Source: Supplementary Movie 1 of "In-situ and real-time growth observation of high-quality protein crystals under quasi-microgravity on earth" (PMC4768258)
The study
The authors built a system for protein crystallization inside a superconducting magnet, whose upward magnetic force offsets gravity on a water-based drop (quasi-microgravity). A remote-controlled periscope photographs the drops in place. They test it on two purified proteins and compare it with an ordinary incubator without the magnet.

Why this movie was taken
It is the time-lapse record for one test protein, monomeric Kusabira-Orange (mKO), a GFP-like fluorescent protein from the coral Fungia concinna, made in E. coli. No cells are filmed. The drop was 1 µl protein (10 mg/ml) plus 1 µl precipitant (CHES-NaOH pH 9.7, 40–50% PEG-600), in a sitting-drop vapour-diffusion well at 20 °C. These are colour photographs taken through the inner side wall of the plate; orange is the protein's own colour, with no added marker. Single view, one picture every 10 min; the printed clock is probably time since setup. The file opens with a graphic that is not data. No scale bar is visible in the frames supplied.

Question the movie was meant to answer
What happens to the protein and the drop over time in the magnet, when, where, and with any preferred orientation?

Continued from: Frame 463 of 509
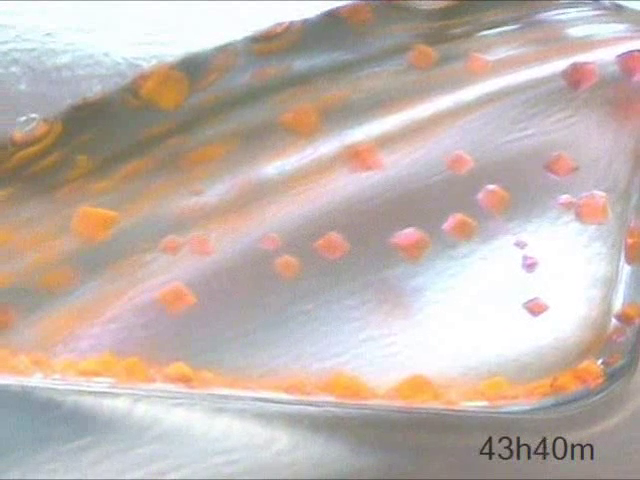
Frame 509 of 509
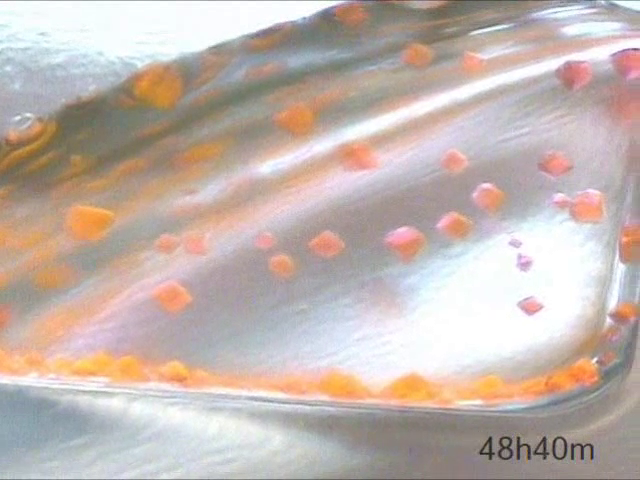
The mKO crystals end the record at or near balance with the solution, showing no resolvable growth, dissolution or new nucleation from 43 h 40 min to 48 h 40 min. Crystals near the rim, in mid-drop and on the floor shift together with the well corner, while their spacing, tilts and pointed corners hold, so none settles or turns.

Over the whole movie, mKO first becomes visibly solid at about 7 h 30 min on the floor plastic and nucleates in a staggered way, mostly until about 18 h. Growth then tapers gradually: typical outlines have about 70% of their final area at 20 h, 85% at 24 h and 97% by 36 h. Slow water loss probably built the supersaturation, and growth then spent it, as the paling solution suggests.

Crystals lie throughout the drop as well as along the floor. Reduced weight probably helped them stay up early, with wall attachment holding most later; the few loose grains drifted rimward or along the surface between about 12 and 22 h. Many outlines are longest roughly along the floor direction, which could be alignment or sideways stretching by the optics. Separating the magnet's effect from attachment needs the no-magnet control.

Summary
MKO is a folded, self-coloured protein, so the drop's colour roughly tracks where it is. Slow water loss to the reservoir probably concentrated mKO and PEG-600 together until dissolved protein exceeded its solubility. The drop stayed clear while its surface changed shape, until a first grain showed at the floor corner at about 7 h 30 min, followed by a floor speck by 8 h and a rim grain by 9 h. Nucleation was staggered, mostly until about 18 h, and growth made the grains recognisable as faceted crystals while the solution paled. A few crystals were loose: two slid beneath the drop surface toward the wall from about 12 h 20 min, and two blurred grains crossed rimward from about 16 h 20 min. The rest grew in place. Growth tapered gradually and did not stop by 20 h: typical outline area was about 60% of its final value at 17 h, 70% at 20 h, 85% at 24 h and 97% by 36 h. After that the crystals kept their size, places and tilts to 48 h 40 min, while the rim crept slowly.

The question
The movie answers this partly. "When" is clear: no solid at 1 h (frame 91), first solid at about 7 h 30 min (frame 150), rapid growth around 15–18 h (frames 219–244), then slowing growth until about 36 h (frame 399). "Where" is clear in one view: crystals lie from rim to floor, and nearly all stay put once seen, although depth and wall attachment are hidden. Orientation is unresolved. Most elongated outlines (12 of 13 late in the movie) have their long axis within about 20° of the floor direction, which could be alignment; a sideways stretch of about a quarter by the optics would give the same result. The companion movie of another protein, zinc protease, in the same system shows many rods standing nearly upright, with some oblique, so preferred orientation is plausible in this apparatus. Both supplied movies were taken in the magnet, so neither can attribute suspension to it.

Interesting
1. Two blurred grains crossed the drop in succession, rimward and downward along the slope of its surface, and braked near the rim. The motion is clear; the cause is not. Residual weight, flow or a moving surface would all fit. Changing the magnetic force slightly, or adding tracer beads, would separate these.

2. Late-appearing crystals, including the tiny pair near the corner, stay much smaller than their neighbours even though larger crystals keep growing to about 36 h. They probably started when little dissolved mKO remained, but impurities may have slowed their faces. I am moderately confident in depletion. Measuring local absorbance, then adding fresh protein to see whether growth resumes, would test it.

3. The floor carries far more crystals than similar heights above it, and the first solid appeared there. Plastic may promote nucleation, or unseen small crystals may have settled early; the side view also compresses floor depth. Changing the floor coating or placing the drop on oil, with and without the field, would test this.

